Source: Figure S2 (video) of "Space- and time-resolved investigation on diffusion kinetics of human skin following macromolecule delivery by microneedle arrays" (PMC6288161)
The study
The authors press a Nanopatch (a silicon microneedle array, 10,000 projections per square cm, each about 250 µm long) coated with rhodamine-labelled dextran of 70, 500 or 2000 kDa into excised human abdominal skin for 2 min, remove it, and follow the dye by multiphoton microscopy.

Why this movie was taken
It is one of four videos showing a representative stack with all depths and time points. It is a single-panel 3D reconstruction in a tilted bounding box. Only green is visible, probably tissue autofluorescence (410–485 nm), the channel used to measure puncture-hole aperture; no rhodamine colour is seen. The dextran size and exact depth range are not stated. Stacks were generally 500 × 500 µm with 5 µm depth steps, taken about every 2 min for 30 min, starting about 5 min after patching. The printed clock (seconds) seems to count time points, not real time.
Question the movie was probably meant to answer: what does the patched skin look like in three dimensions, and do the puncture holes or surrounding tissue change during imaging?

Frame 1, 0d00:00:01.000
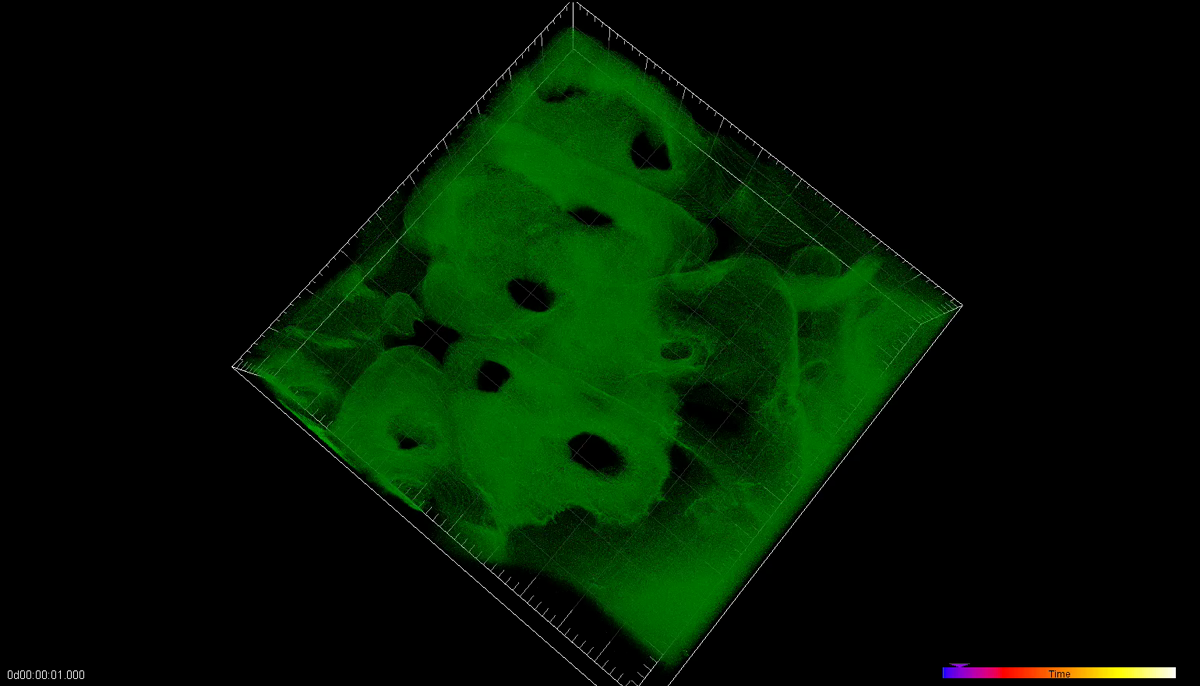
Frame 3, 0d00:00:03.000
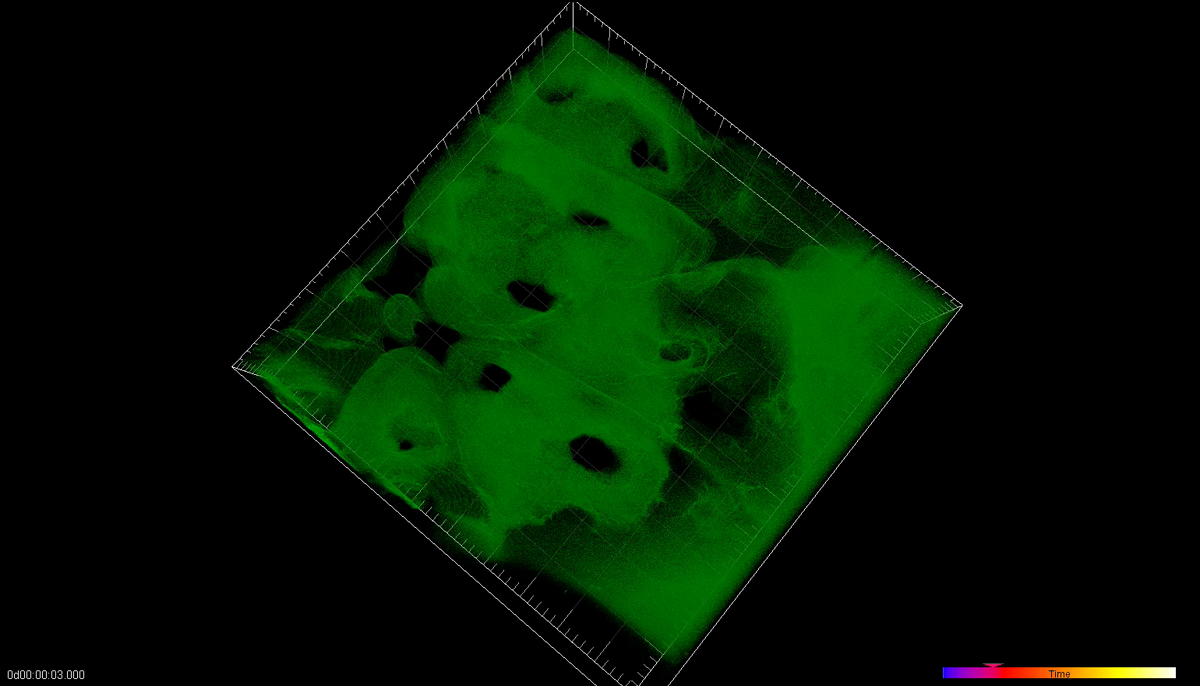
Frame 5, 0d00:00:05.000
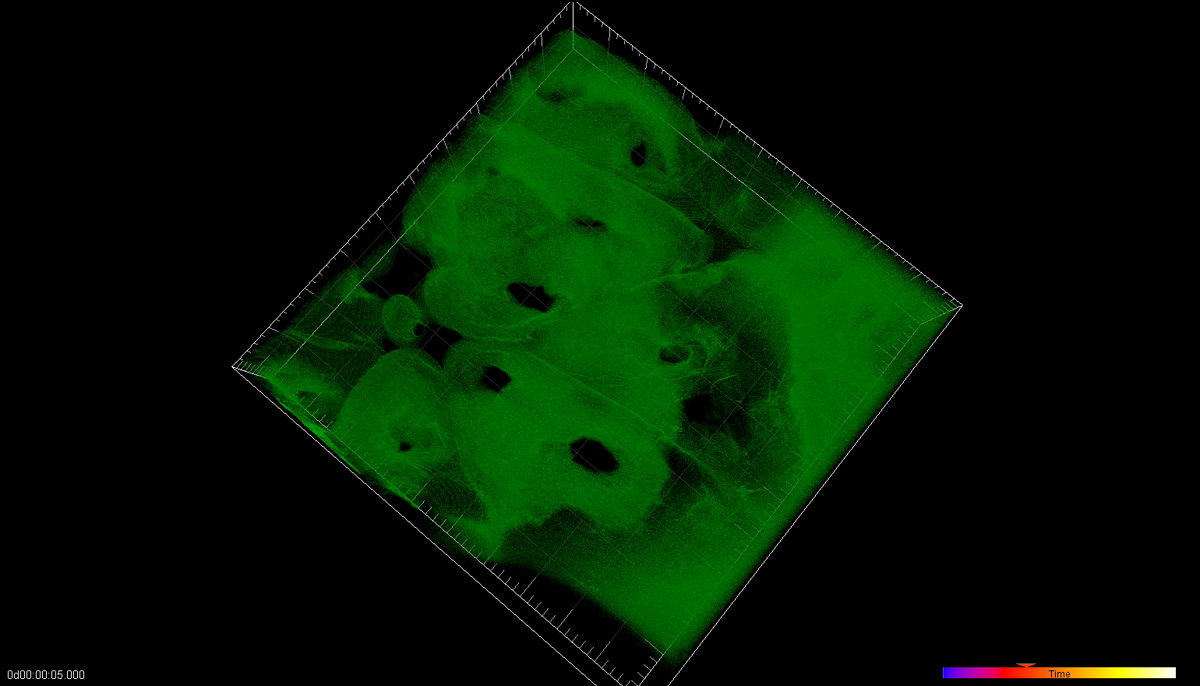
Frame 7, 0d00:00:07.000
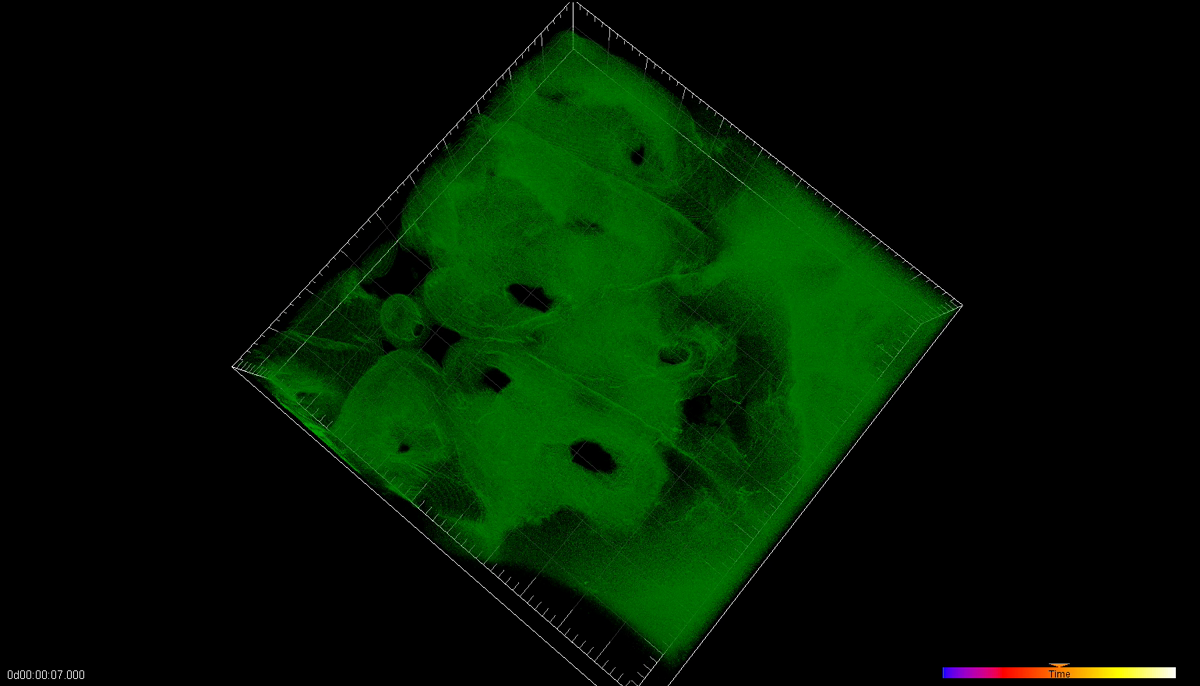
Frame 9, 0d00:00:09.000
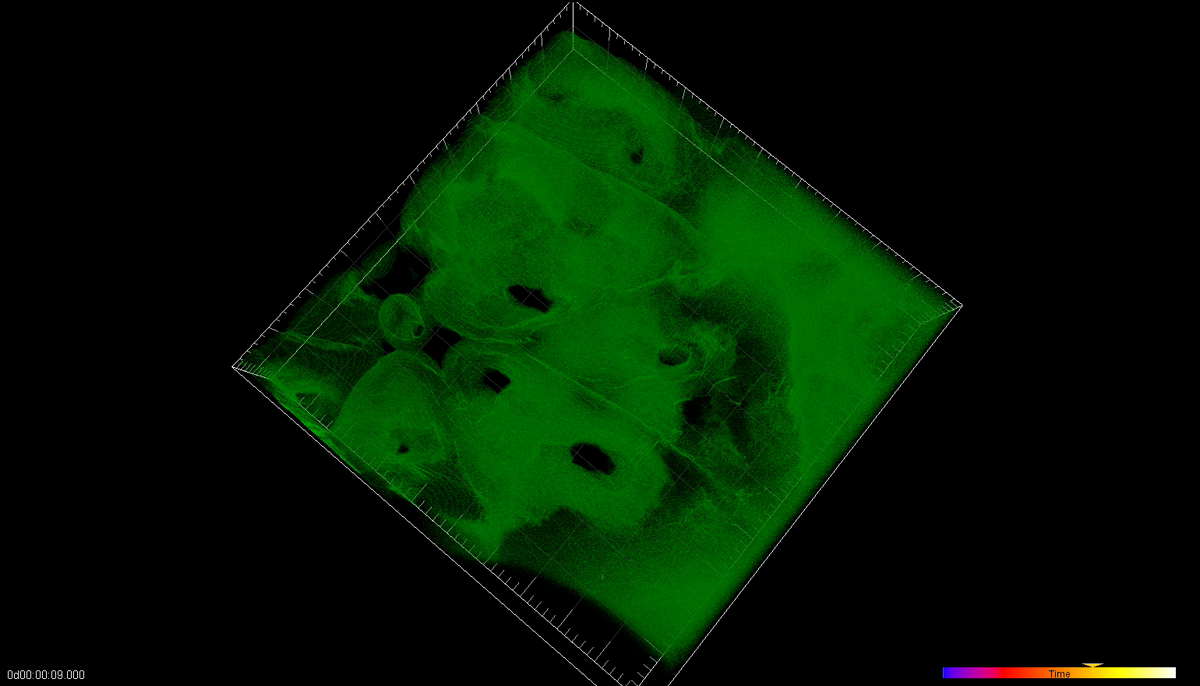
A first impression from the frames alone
Initial size does not predict which punctures disappear. Seen: at clock 0 (frame 15) the angular puncture is about as large as the central one and larger than the across-furrow one, yet by frame 14 it is a faint spot while the other two remain open. This weakens the explanation in the notes that small wounds close first because their walls have less distance to travel. Inference: location matters more. The two punctures that vanish, angular and slit-like, lie at the same end of the row, near the part of the sheet that advances, so local swelling, tilt or covering may control closure.

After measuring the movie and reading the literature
Large skin punctures vanish regardless of starting size
In one field of microneedle-punctured skin, three of the six large holes, including the second largest, faded almost or fully from view while three on the other side stayed at least partly open, but the movie is a projection, so fading is not proven to be closure and the cause is untested.

Two tests that the location claim needs could not be run: matched-depth sections of each hole, and other samples. What follows rests on one field seen from two camera angles.

When a microneedle patch is pulled from skin it leaves holes. The first reader saw a large angular hole disappear while a similar and a smaller one stayed open, and argued that location matters more than size.

The observation holds. In the tilted view the angular hole starts at 1178 dark pixels, the central at 1017 and the across-furrow at 715; they end at 0, 468 and 334. From above, angular starts twice as large as central (1072 against 540) and reaches zero, while central and across-furrow keep 16% and 49%. Tissue brightness is flat. Of six large holes, three end at 0-3% and three at 16-49%.

Among those six, size does not predict loss (rank correlations -0.37 and 0.09), whereas left-right position orders half-times perfectly, from 2.0 to 8.8 steps. The axis was chosen after looking. Three tiny pits also vanish, one of them the leftmost hole of all. With all nine, hand-worked ranks give about -0.6 for position. In the tilted view alone, the two smallest large holes go first. So position is not a rule for every hole, and size is not wholly irrelevant.

What position stands for is untested. All six large holes lose dark area, so some real narrowing is likely. But in this type of rendering a hole looks dark only if nothing bright lies along the line of sight. Early on, a right furrow gap fills (1602 to 0 pixels) while two left/top gaps open, and part of the angular hole turns grey within a kept outline. I infer tissue movement relative to the imaged block. Against this, a tracked speck shows no clear depth change, the left gaps later shrink, left-side hole cores also turn grey, moving fluid could explain the furrows, and the slit narrows like a closing cut.

The paper says aperture was measured to correct for size change, but in the text read and Figs 3, 4, 5 and 7, I found no aperture curve or per-hole fate; Figs 1, 2 and 6 were not opened. The nearest paper opened, PMC7075281, follows closure over hours without comparing neighbouring holes in the passages read.

Verdict: 'size decides' fails for the large holes in this field. 'Location matters' describes six holes; covering by tissue movement and true local closure remain undecided. The raw stack, aligned to the skin surface at each time point, would settle it.

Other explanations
1. True closure at a rate set by location, through local tension or swelling (about 25%). For: the slit's minor axis falls 21 -> 8 px by clock 7 with orientation kept; the bright speck shows no clear depth shift. Against: grey filling with kept outline in the angular hole. Untested without depth-matched sections.
2. Shallower or differently tapered punctures on the right, hidden by a small shift or recoil (about 15%). For: penetration varies, 149 +/- 49 um. Against: all 6 cores start at 1-4% of tissue brightness, so none is visibly blind at clock 0. Depth of each hole is untested.
3. Small holes go first (about 10%). For: all 3 tiny pits vanish; in S2 the two smallest of the large six vanish first (about -0.5, by hand). Against: from above, angular is second largest of six and has the shortest half-time; size correlation is -0.37 (six) or about -0.3 (nine, by hand), i.e. not small-first.
4. Display brightness or frame splicing: rejected (flat tissue level, clocks in order apart from one near-duplicate).

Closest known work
Nearest: PMC7075281 (opened, selected passages): microneedle indentations shallower at 4 h and nearly resealed at 24 h by optical coherence tomography. Same: imaging of closing punctures. Different: hours rather than tens of minutes, and no hole-by-hole comparison in the passages read.
PMC7609754 (opened, selected passages): micropore lifetime of tens of hours by impedance, differing with skin type. Different: whole treated site, between people.
PMC8006208 (opened, selected passages): review; resealing depends on needle length, number and occlusion; confocal microscopy can follow hole dimensions. No within-array position effect in passages read.
PMC8874562 (opened, no match for closure terms).
Left as new: only the within-field comparison that a large hole can disappear before smaller neighbours. The searches (titles and abstracts only) found no hole-by-hole test of size against position.

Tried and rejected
Brightness drift and splicing as causes (rejected). Foreshortening of starting size: checked in S4, which makes angular even larger relative to central and shows the slit was foreshortened. Triangulating hole depth from two views: box corners fit within 1 px, but outlines are not fixed points, so inconclusive. Tracking a fixed speck: no clear depth shift, S4 match as low as 0.42. Red movies as a test of tissue shift: saturated over holes. Position as a rule for all nine holes: fails for the left pit.

